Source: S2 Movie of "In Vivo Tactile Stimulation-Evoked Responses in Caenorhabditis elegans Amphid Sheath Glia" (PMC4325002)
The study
The authors touch the nose tip of living day 2 adult worms with a fine glass probe and use patch-clamp recording and calcium imaging to examine the AMsh glial cell, comparing it with the neighbouring touch-sensing neuron ASH.

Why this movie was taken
It is the test with the smaller nose touch (10 µm probe displacement, 2 Hz train for 5 s); other movies use 20 µm. The worm is wild type (N2) carrying transgenes. The vap-1 promoter drives the calcium sensor GCaMP5.0 (brighter when calcium rises) in the AMsh cell, along with mCherry, a calcium-insensitive reference. One greyscale panel is shown, taken to be GCaMP5.0 as the caption implies. The AMsh cell has a cell body and a process that reaches the nose tip; neither is labelled in the frames. The printed label reads "AMsh glial cell, 10 µm nose touch". 60× objective; no clock or scale bar is seen in the first and last frames, and frame interval and touch onset are not stated.

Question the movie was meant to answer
Does calcium in the AMsh glial cell change with a 10 µm nose touch, and if so where, when and how much?

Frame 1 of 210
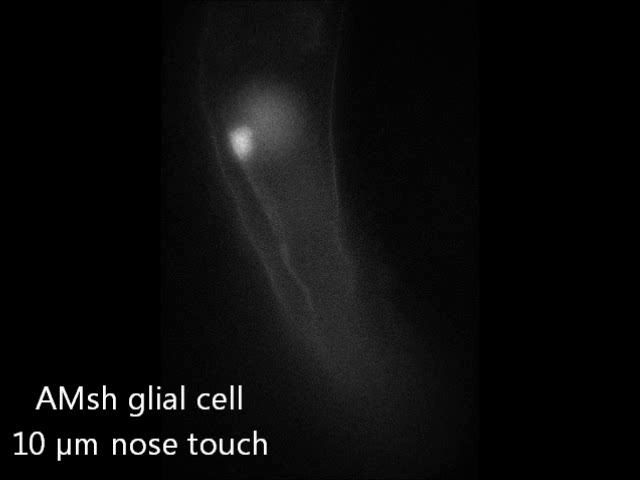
The AMsh glial cell appears to be at rest: GCaMP5.0 fills a compact, tapering cell body and faintly traces one thin process running forward toward the nose. A single frame cannot prove this is baseline, since touch onset is not given and no probe is recognisable. The brighter cell body does not mean higher calcium there; it is thicker and holds more sensor than the process. The broad, soft glow beside it is probably the other AMsh cell body, out of focus on the opposite side of the head.

From other work, each worm has two AMsh glia, left and right. At the nose, each wraps the sensory endings of its amphid neurons, including ASH, and secretes matrix around them, helping to control the ionic surroundings in which they signal. This places the glial ending where nose touch deforms tissue.

The experiment asks whether a small, repeated touch raises calcium in the glia as well as in touch neurons. Calcium could enter through mechanically gated channels in the glial ending and spread back to the cell body, be released from internal stores, or follow signals from neurons. A rise beginning in the process would favour a start near the nose, though timing alone would not identify the channel or show that the glia sense touch themselves.

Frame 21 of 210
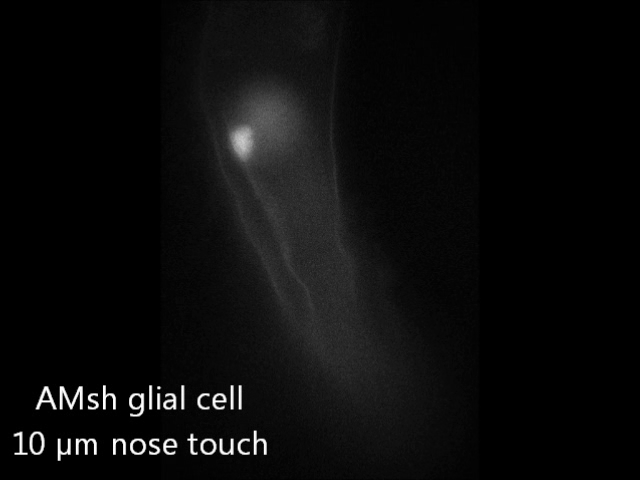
The AMsh glial cell stays at rest over this stretch: GCaMP5.0 keeps its low level in the thin process, with no brightening starting at the nose end or travelling back. The cell body and the out-of-focus glow, probably the partner AMsh cell, each lose about 4–6%, but the surrounding tissue fades by about 5% too, so bleaching explains this better than falling calcium. In cells generally, a resting level is kept by pumps and exchangers that remove calcium as fast as it leaks in, and the same balance probably holds here.

The head shifts only very slightly, with no repeated back-and-forth displacement of the cell that would mark the touch train. The touch has therefore probably not begun, but a 10 µm push at the nose might barely move tissue this far back, and each recorded image is repeated for about four frames, so a 2 Hz rhythm could slip between images. The steady process gives a reference for judging any later rise, provided the slow fade is allowed for.

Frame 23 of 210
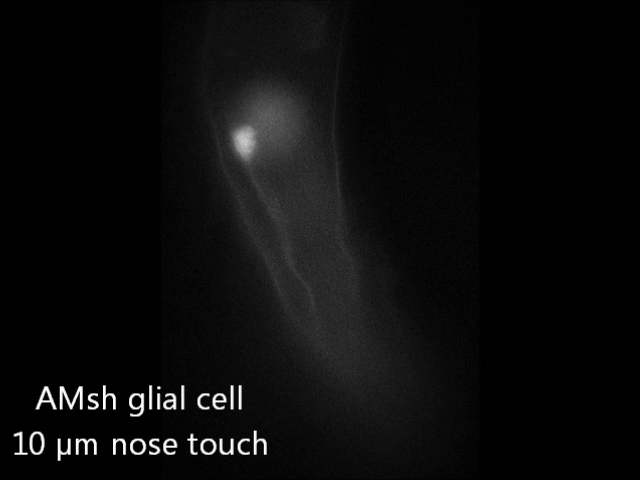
The AMsh glial cell is carried along by a small, abrupt movement of the head, with no detectable calcium rise. The cell body, its process and both edges of the body shift sideways together by the same small amount between one recorded image and the next, after holding almost still, so the whole head moves rather than the glia changing shape. GCaMP5.0 stays at its resting level in the cell body and along the visible process.

This could be the first push of the probe reaching the tissue behind the nose, or a brief contraction or slip of the worm, and one shift cannot show a 2 Hz rhythm. In the companion movie of a 20 µm touch, the front of the AMsh process is already bright by the time the head is jolted. A push with no rise at all would therefore be unexpected, which leaves the worm's own movement at least as likely, although a smaller touch might act more slowly.

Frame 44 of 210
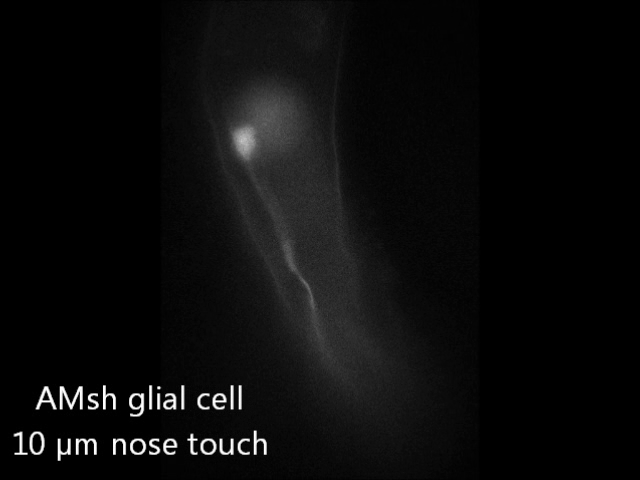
The AMsh glial cell now raises calcium in its process, starting at the nose end and advancing back toward the cell body. GCaMP5.0 stays low until frame 35, brightens at the nose end at 36, about triples above its surroundings in the forward process at 40, and reaches the middle by 44, one step per recorded image. The cell body does not respond; it only continues its slow bleaching fade. A focus shift is unlikely to mimic this ordered advance, since the body edges and cell body look much the same.

The direction favours calcium entering or being released near the nose, where the probe deforms tissue. A second, blurred streak beside the nose end brightens in the same image, at 36, so the partner AMsh ending probably responds too. The head has stayed in the place it took at frame 23, and the rise comes three images after that shift, so the shift may not have been the touch.

The spread could be passive diffusion, but the strong signal farther back suggests amplification along the way. In later work, knocking down the L-type calcium channel EGL-19 in AMsh weakens the touch response [PMC9247319], so voltage-gated entry is a candidate, alongside internal stores. Neuronal signals to the glial ending could also start the rise.

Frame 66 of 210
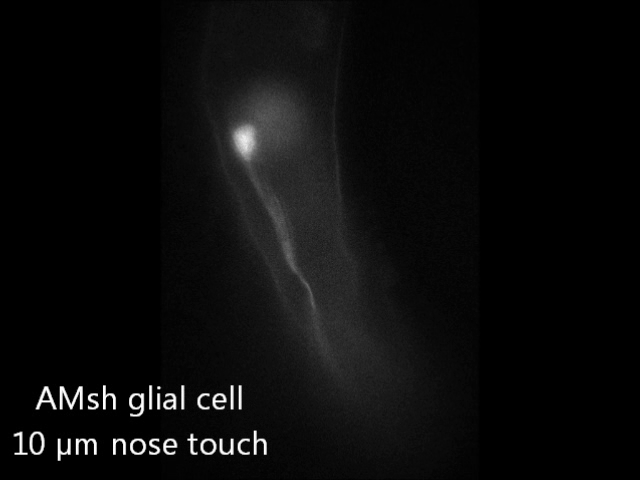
The AMsh glial cell carries its calcium rise back into the cell body while the forward process stays raised. GCaMP5.0 brightens along the rear half of the process from frame 49, reaches the stretch just in front of the cell body at 57, and the cell body itself rises from 57, reaching about a quarter above its level just before the wave by 66. The forward process sags by roughly an eighth but remains near three times its resting signal above the tissue around it, so it has eased from its peak rather than recovered. No comparable shift of the body edges suggests a focus change.

This is now a travelling wave that leaves calcium high behind it: entry or release in the process probably continues, nearly matched by removal. Diffusion from a thin process should be heavily diluted in the larger cell body, so release from internal stores or local entry probably renews the signal. The slow, stepwise arrival, about five recorded images from nose end to cell body, argues against voltage spread alone, which would normally reach the whole cell almost at once.

The partner's blurred cell body shows no clear rise, although its nose ending brightened earlier.

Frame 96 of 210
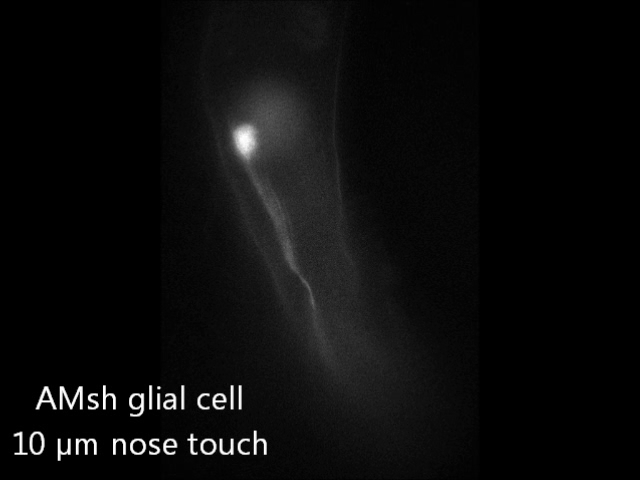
The AMsh glial cell brings its cell body to peak calcium while the process holds its own rise. GCaMP5.0 in the cell body climbs to about frame 83, roughly half again its level just before the wave arrived, then slips by about 7% by 96, so removal has begun to win there. The process does not recover over the same frames: its forward and middle parts keep about two and a half to three times their resting signal above the tissue, and the rear part goes on brightening a little. No second wave starts from the nose end. The cell body keeps its outline and position, so movement does not explain its brightening.

A process that stays high for this long probably has a continuing source, through its own membrane or from stores, because its large surface for its volume should let pumps empty it quickly. Calcium passing from it could help feed the cell body, but seems too little to lift that larger volume alone, which supports the earlier idea of local renewal. A small bright core of the cell body is clipped from about frame 70, so the true peak is somewhat higher than it looks.

The partner's blurred cell body still shows no clear response.

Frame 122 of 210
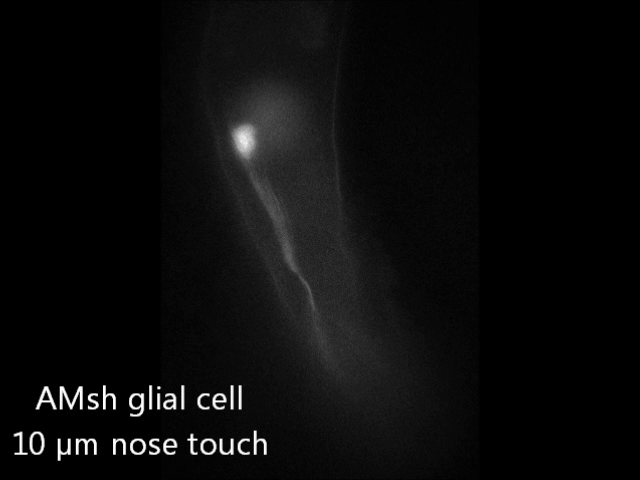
The AMsh glial cell is clearing calcium from its cell body, although its process has not begun to recover. GCaMP5.0 in the cell body fades steadily and without rebounds, by about 11% from frame 96 to 122, and its outline is little changed. The surrounding tissue loses only about 4% over the same frames, so bleaching can explain only part of the dimming. The forward and middle process hold their raised level, the short stretch next to the cell body fades slightly with it, and no new wave starts from the nose end.

Pumps and exchangers in the cell body, probably including uptake back into stores, are now outpacing release and entry. The decline is gentle compared with the cell body's earlier rise, which fits a large volume emptied across relatively little membrane, perhaps with some calcium still arriving from the raised process. A calcium sensor near the top of its range also registers the first part of a fall weakly. The partner's blurred cell body still shows no clear response.

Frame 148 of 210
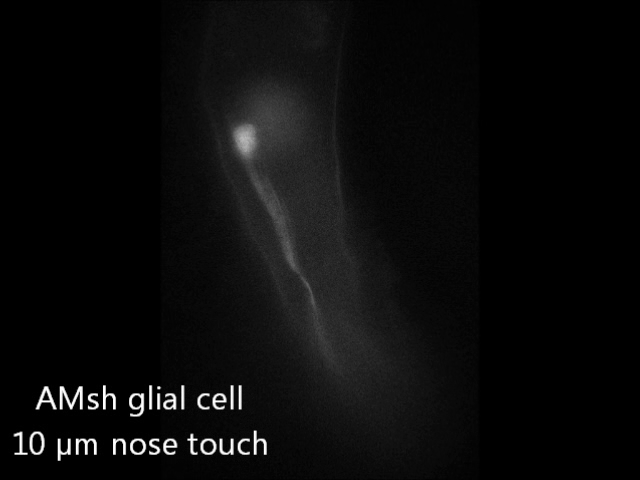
The AMsh glial cell keeps clearing calcium from its cell body, and nothing restarts the response. GCaMP5.0 there falls by about 20% from frame 122 to 148, faster than in the stretch before, while the surrounding tissue loses only about 2%, so most of this is real calcium removal. By about 143 the cell body is back to the brightness it had just before the wave reached it; since bleaching has dimmed the sensor meanwhile, its calcium is probably still somewhat raised. Removal alone should slow as calcium falls, so a steepening fall suggests that a continuing source is switching off, or that the sensor is leaving the top of its range, where it responds weakly.

The process behaves differently: its forward and middle parts lose only a few per cent and stay far above rest. Either calcium is still entering or being released there, or the process removes it much less well than the cell body. No fresh rise starts at the nose end, so the cell has so far given one long wave, although separate rises for each 2 Hz push might not be resolved. The partner's blurred cell body still shows no clear response.

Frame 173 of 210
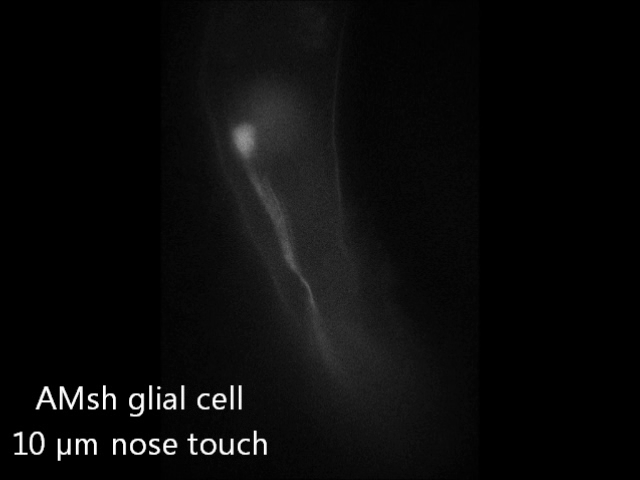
The AMsh glial cell is bringing calcium in its cell body close to rest, with no new wave arriving from the nose end. GCaMP5.0 in the cell body fades smoothly by a further 18% or so from frame 148 to 173 while its outline holds, and ends about a fifth below its level just before the wave. Calcium need not have fallen below rest: the surrounding tissue has faded by about a sixth since then and the partner's blurred cell body by nearly a third, so bleaching and slow focus drift can account for most of that deficit. Without the mCherry reference in view, the moment of full recovery cannot be fixed.

The process barely fades over the same frames and stays well above its resting level, despite the same bleaching. The cell body therefore recovers before the process, the reverse of the order in which they responded. Pumps and uptake into stores probably dominate in the cell body, while continued entry or leak from stores may hold the process up.

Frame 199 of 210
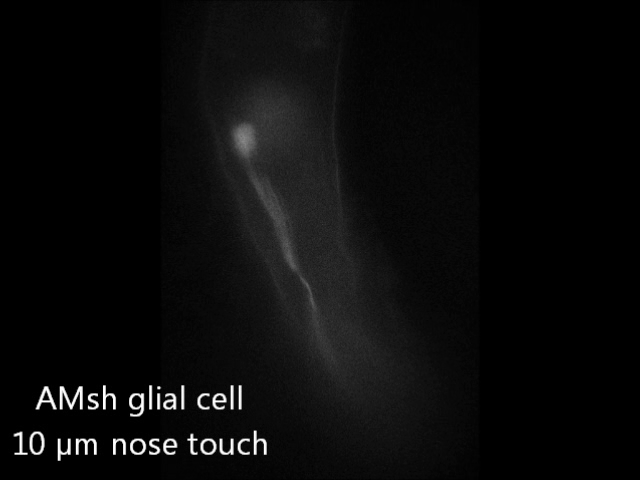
The AMsh glial cell is nearing the end of recovery in its cell body: signal there falls only a little further, and no new wave starts from the nose end. GCaMP5.0 in the cell body dims by about 10% from frame 173 to 199, less than in the two stretches before, as expected when little excess calcium remains. The partner's blurred cell body fades by a similar proportion without ever having clearly risen, so bleaching and slow focus drift probably account for much of this late loss.

The process hardly changes and is still plainly visible along its length, whereas at rest it was only faintly traced. Its calcium probably remains above the starting level, since bleaching would dim it rather than keep it bright. A continuing entry or leak from stores, balanced by pumps, could hold it there, although a small change of focal plane could add to its visibility.

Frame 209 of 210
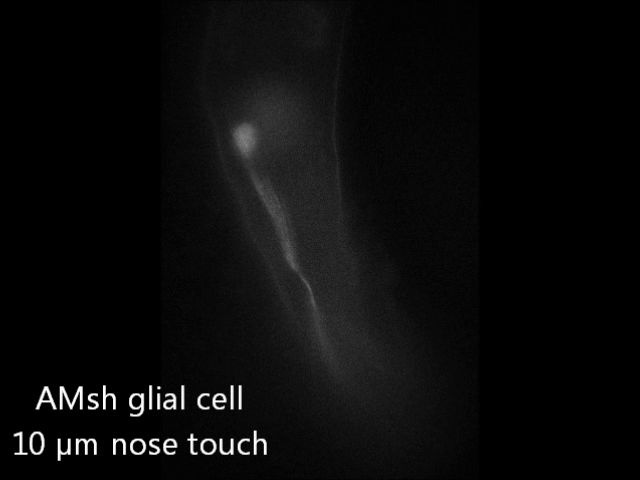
The AMsh glial cell shows no further clear calcium change: GCaMP5.0 in the cell body falls by only about 3%, the process holds its level, and no new wave starts from the nose end. Removal and remaining entry or leak are probably close to balance. Bleaching or slow focus drift is enough to explain the remaining dimming.

The recording ends with the cell body near or below its starting brightness after allowing for bleaching, but with the process still more than twice as far above the tissue as at rest. Full recovery of the process is therefore not shown. A slow return of calcium is likely, but a changed focal plane could also help keep the process bright.

In this worm, the glia gave one wave, from the nose end of the process to the cell body, followed by a long decline in the cell body alone. That fits a response to the 10 µm touch, but without marked touch onset or the mCherry reference, its delay and true size cannot be fixed, nor can direct touch sensing be separated from neuronal signalling in this recording.

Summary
The two AMsh glia wrap the amphid sensory endings at the nose, so calcium entering there can report touch or nearby neuronal activity. GCaMP5.0 in the process stayed at rest until frame 35, while cell body and tissue slowly bleached; the head made one sideways shift at frame 23 and stayed there. Calcium then rose at the nose end at 36, in the forward process at 40, in the middle by 44 and in front of the cell body by 57. The partner's blurred nose ending brightened at 36 too. The cell body rose from 57, peaked near 83 at about half again its level just before, and was falling by 91, fastest between about 122 and 160. The process did not recover: it kept two to three times its resting signal to the end. No second wave appeared. Local entry or store release probably renewed the signal along the way.

The file holds 49 distinct images, each repeated about four times, so times are frame numbers only. Later work from these methods sampled once per second [PMC9247319]; if that held here, the wave took roughly five seconds to reach the cell body.

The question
The movie answers partly. In this worm, AMsh calcium does change: first at the nose end and along the process (frames 36–57), then in the cell body (57–83), which declines afterwards while the process stays raised. Frames 35, 44, 83 and 209 show this best. The steady process before 36 and the ordered spread argue against a focus artefact.

The link to the 10 µm touch is plausible but unproven, because touch onset is unmarked. The shift at frame 23 came three images before the rise and did not rebound, so it may not be the touch; in the 20 µm companion movie the front of the process is bright by the time the head jolts. That worm shows the same order, front of process first and cell body last. Amplitude is approximate: a small core of the cell body is clipped near the peak and the mCherry reference is not shown. One worm cannot show how reliable the response is.

Other recordings favour a response that does not need ASH: with amiloride and 20 µm touch, the AMsh cell body still brightens in one companion movie while the ASH cell body stays flat in another. These are different worms and a larger touch. Later work reports that AMsh glia sense nose touch, through a channel not yet identified [PMC12231307].

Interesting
First, the signal reached the large cell body strongly and late. Entry through the L-type channel EGL-19, which supports the AMsh touch response [PMC9247319], or regenerative release from stores could carry it; moderately likely. Test by imaging faster at lower gain after AMsh-specific knockdown of egl-19, the IP3 receptor (itr-1) or the ryanodine receptor (unc-68).

Second, the last compartment to respond recovered first: the cell body returned about to rest, allowing for bleaching, while the process stayed high. The process may keep a calcium source or clear calcium poorly, or its focus may have changed. The difference is clear, its cause uncertain. Test with GCaMP/mCherry ratios, focal stacks, longer recording and unstimulated bleaching controls.

Third, the rear process became visible as a broad band with hints of two strands, while the partner's nose ending responded but its blurred cell body showed no clear rise. The partner's process may overlap there, or this process may be flattened. I am unsure. Test by labelling one AMsh cell and imaging both in volume during touch.

